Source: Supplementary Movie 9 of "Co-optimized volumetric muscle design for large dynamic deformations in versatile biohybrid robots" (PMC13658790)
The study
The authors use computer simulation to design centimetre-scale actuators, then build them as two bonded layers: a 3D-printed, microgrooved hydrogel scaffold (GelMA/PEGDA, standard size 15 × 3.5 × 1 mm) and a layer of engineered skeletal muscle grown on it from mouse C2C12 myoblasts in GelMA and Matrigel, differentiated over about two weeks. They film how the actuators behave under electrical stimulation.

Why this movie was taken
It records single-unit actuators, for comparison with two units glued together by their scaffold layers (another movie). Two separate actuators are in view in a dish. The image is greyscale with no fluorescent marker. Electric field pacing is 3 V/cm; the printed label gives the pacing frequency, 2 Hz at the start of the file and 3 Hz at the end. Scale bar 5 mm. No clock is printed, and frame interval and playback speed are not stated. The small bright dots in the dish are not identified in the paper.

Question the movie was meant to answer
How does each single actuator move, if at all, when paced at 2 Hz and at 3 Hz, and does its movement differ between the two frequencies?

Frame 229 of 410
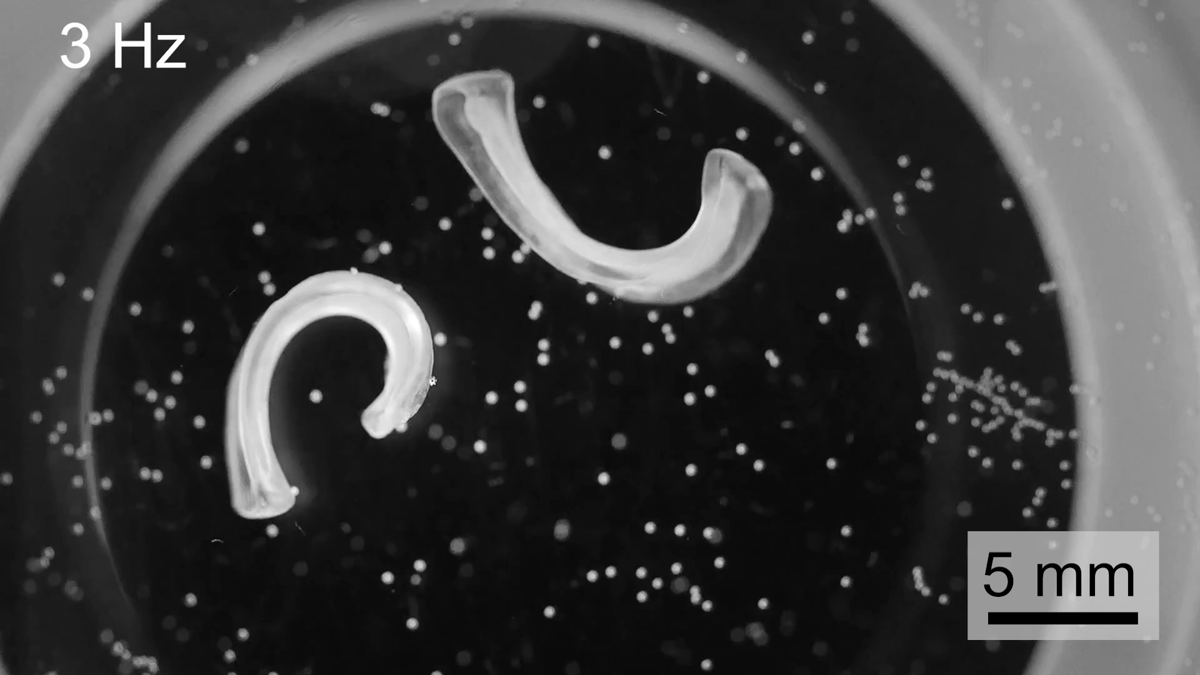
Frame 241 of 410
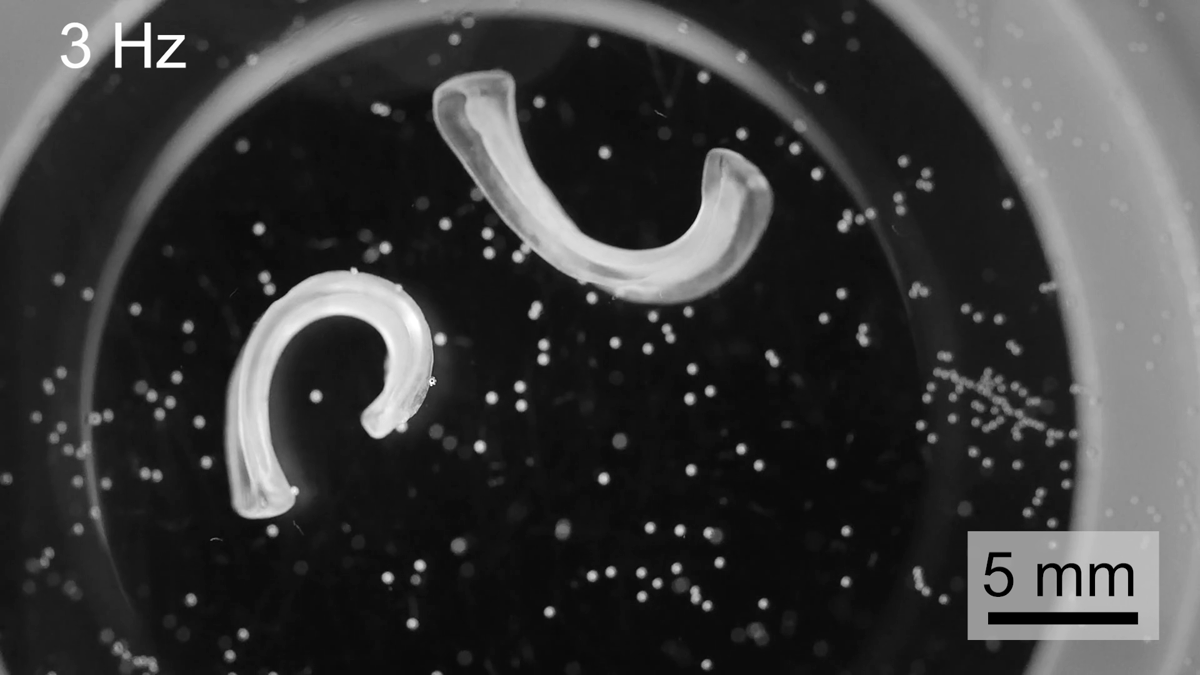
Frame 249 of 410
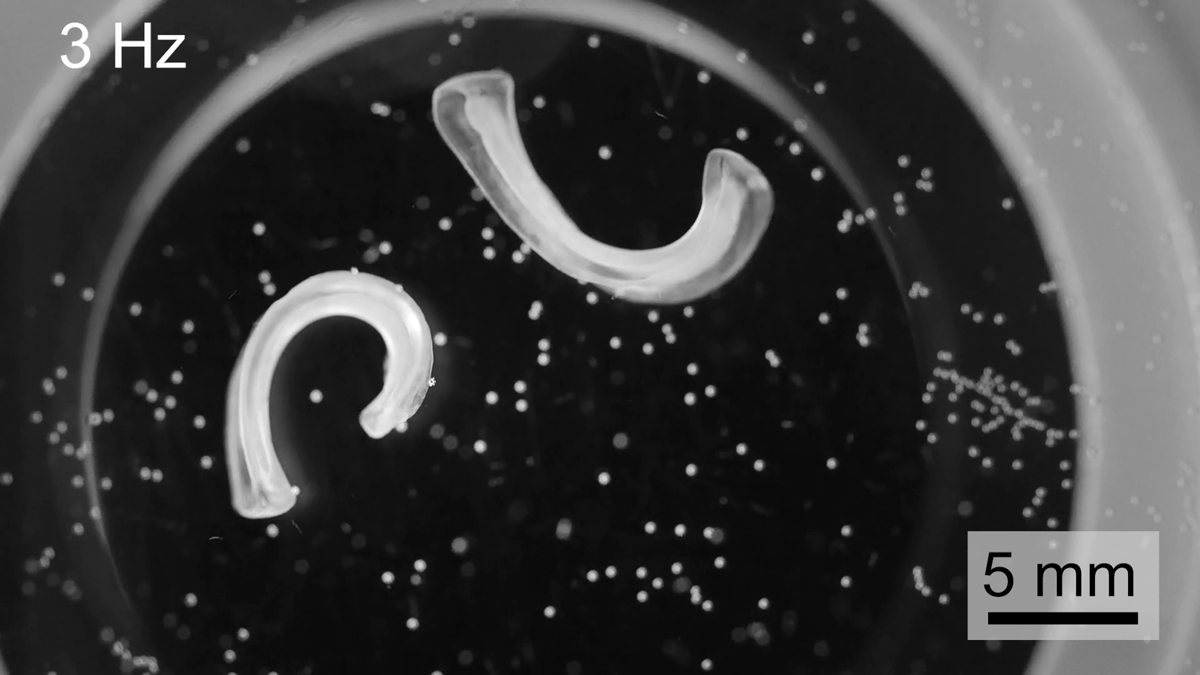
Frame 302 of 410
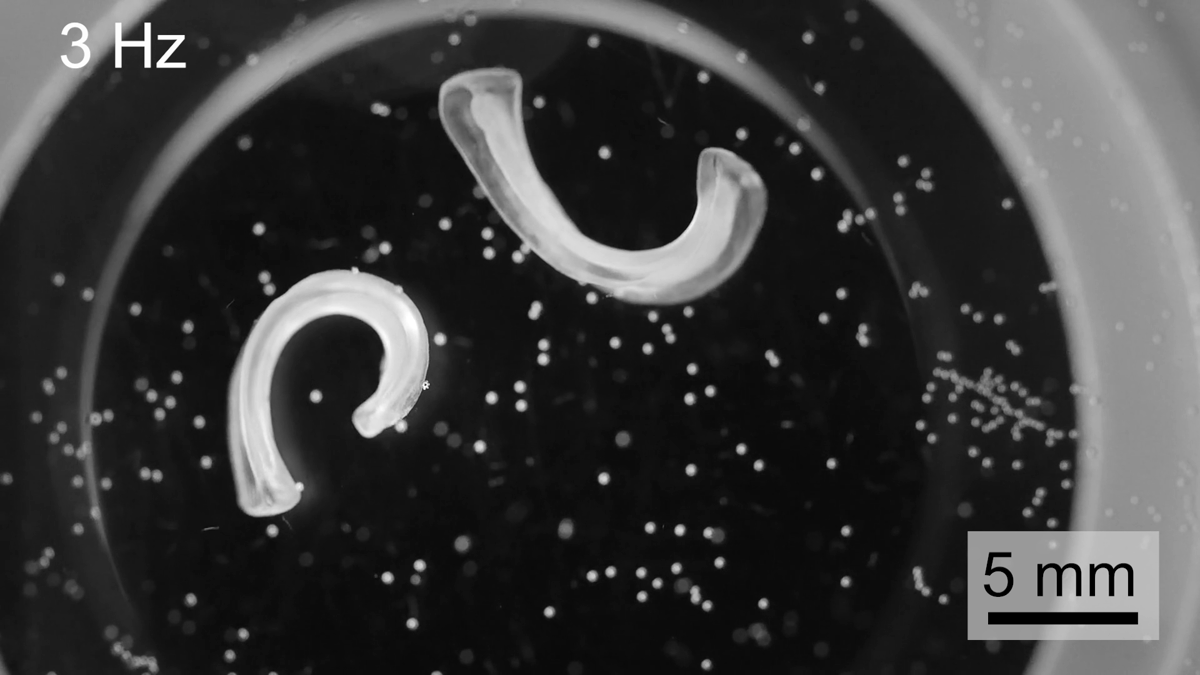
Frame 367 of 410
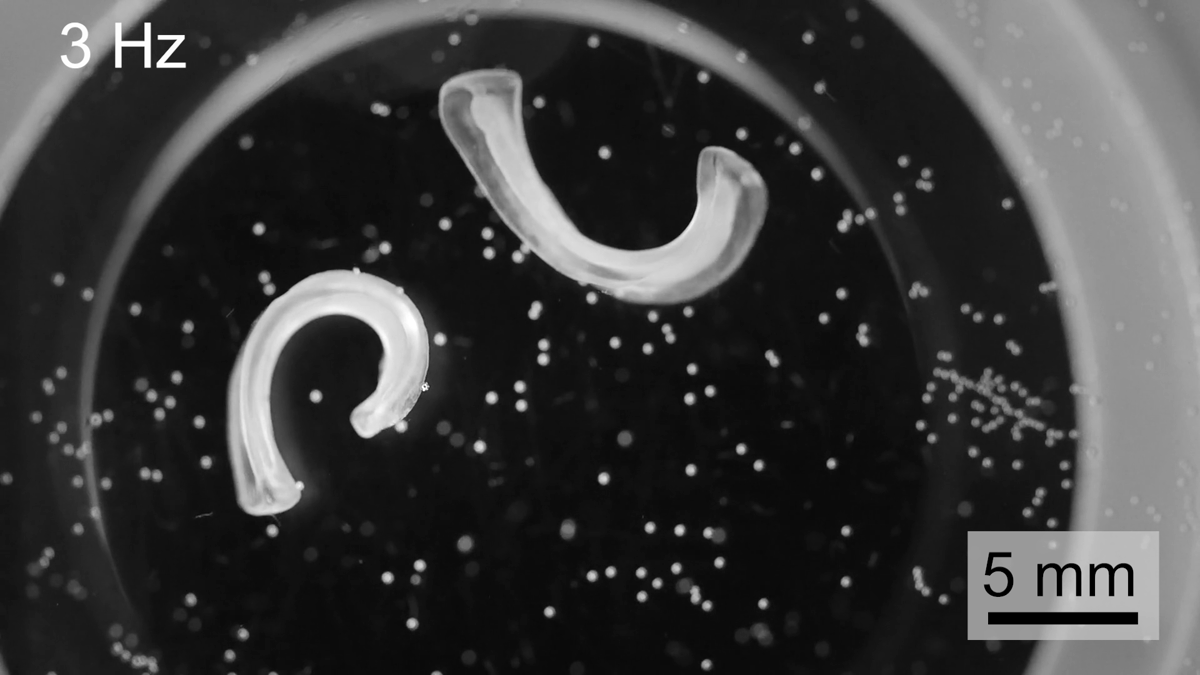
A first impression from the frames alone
The hook contracts on every second 3 Hz pulse while its neighbour follows every pulse, so faster pacing gives it fewer strokes. Seen: the U flexes 22 times, about every 8.3 frames. The hook flexes 11 times, about every 16.7 frames, with no slip in parity to the end; the kymograph shows evenly spaced hook strokes at 3 Hz, wider apart than at 2 Hz. At 2 Hz both strips answered every pulse. Known: excitable tissue can show 2:1 block when recovery outlasts the pacing interval, but healthy skeletal muscle normally follows 3 Hz with ease. Inference: this strip has unusually slow recovery of excitation or calcium release, or 3 V/cm lies near its threshold. It matters for robot design because the hook's cycle rate falls from about 2 Hz to about 1.5 Hz when pacing is raised, and two glued units with different capture limits would beat out of step.

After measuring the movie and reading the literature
One muscle strip skips every second fast pulse
When pacing was raised from 2 to 3 pulses per second, one of two lab-grown muscle strips in the same dish contracted on only every second pulse, so it beat more slowly (1.5 per second) than before while its neighbour kept up.

First, what could not be tested: why the strip skips. No stimulator trace, calcium image, fixed-pulse-width series or unpaced clip of this strip exists in the files, and the effect is in one of two strips, in one recording.

What is seen is clear. Two strips of engineered muscle lie in one dish under one nominal field. At 2 Hz both contract on every pulse (14 of 14). At 3 Hz the U-shaped strip gives 22 strokes and the hook 11, all on the same alternate beats of its neighbour. On the skipped pulses the hook is still (10 of 10 scored). The first reader's observation is right: faster pacing lowered this strip's rate from 2.0 to 1.5 Hz.

The 2 Hz clip holds a hint. There the hook's strokes alternate narrow and wide (about 4.4 against 5.4 frames) for 12 of 14 beats, in three parts of the strip, while the U's do not. The alternation is gone in the last two beats.

The best reading is 2:1 capture: the tissue is not ready 333 ms after a beat and only just ready at 500 ms. It is already relaxed before the missed pulse, so slow relaxation is excluded. Some measurements do not fit simply. The 3 Hz strokes are smaller and briefer despite longer rest, and the hook changes from lagging to leading the U. The first may come from a confound the first reader did not see: pulses were set at 1 % duty cycle, so they were probably a third shorter at 3 Hz. Alternately unequal pulses, or a spontaneous rhythm entrained by the pulses, remain open; another actuator in the study does beat on its own.

It is not general: 0 of 2 other scorable 3 Hz movies show it. Both arms of the glued double unit follow 3 Hz, so the forecast that glued units would beat out of step is not borne out there, though what I read does not say whether the hook is one of them.

The paper plots the fact without remarking on it. Supplementary Fig. S16 shows Construct 1 at '3 Hz' contracting at 1.5 Hz, and its caption exchanges the 2 Hz and 3 Hz panels. Unit 1's '3 Hz' values in S17 therefore appear to describe a strip beating at 1.5 Hz. Incomplete following of 2 Hz by single C2C12 myotubes is known and blamed on immaturity (PMC10640616). What is left as new is the strict 2:1 response of a whole strip beside one that follows, with alternation at the lower rate. The decisive test is stepped pacing at fixed pulse width with the stimulus recorded.

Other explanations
1. Alternating stimulus (every second pulse weaker or reversed), hook near threshold and U far above it: about 17 %. For: covers both the 3 Hz skipping and the 2 Hz alternation; no stimulator trace is shown. Against: one function generator at 1 % duty cycle would normally give identical pulses; alternation fades by beats 12-13; both arms in Movie 10 follow 3 Hz (a different session, so weak evidence).
2. Spontaneous rhythm near 1.5 Hz, entrained by the pulses: about 15 %; free-running: about 3 %. For: another actuator beats spontaneously at about 3.5 Hz and overrides 1 Hz pacing; the hook leads the U at 3 Hz; first stroke off by 0.5 frame. Against: 11 of 11 locked to even beats without drift. No unpaced clip of the hook, so not excluded.
3. Slow or fused contraction hiding a response: <2 %. Hook is flat around the missed pulse.
4. Video artefact: <1 %. The neighbour in the same frames beats at 3 Hz; Fig. S16A shows the same 1.5 Hz.
5. Mechanical coupling or flow from the U: <2 %. The hook moves first at 3 Hz.

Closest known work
Nearest, opened at passages: PMC10640616. C2C12 myotubes paced by light or 20 ms electrical pulses. Same: following fails as rate rises (light 2 Hz: 40 % of cells reach target, mean 1.44 Hz; electrical 2 Hz: mean 1.94 Hz), blamed on low maturation or room temperature. Differs: single myotubes at 0.5-2 Hz; no strict 2:1 response of a whole tissue and no preceding alternation in the passages read.
PMC5593883, opened at passages: C2C12 calcium transients at 3 and 5 Hz sum rather than fail, which shows C2C12 can follow 3 Hz.
PMC13658790 (source), opened: plots the 1.5 Hz trace without comment.
PMC11466891, not opened: alternans in rabbit heart cells; same kind of instability, other tissue.
What is left as new: a strict 2:1 response in a centimetre-scale C2C12 strip next to a strip that follows, with alternation at 2 Hz. Seven searches in all, open PMC titles and abstracts only, found no such report.

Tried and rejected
Frame duplication or splices: none within clips. Small response on skipped pulses: none above noise. Alternation as half-frame sampling: rejected because the U, sampled identically, shows <=0.3 frame and flips parity, against about 1 frame in the hook. Hook-tip registration saw almost no vertical motion, so template projection over three hook regions was used. My hook kymograph row in a check missed the moving edge and was not used. The Movie 3 frame-difference spectrum peaks at 6 Hz and 2 Hz (harmonics), so it is not counted. Movie 12 spectrum unusable. S16F's early alternation was not clearly reproduced by my per-arm tracking, so it is not used as support.

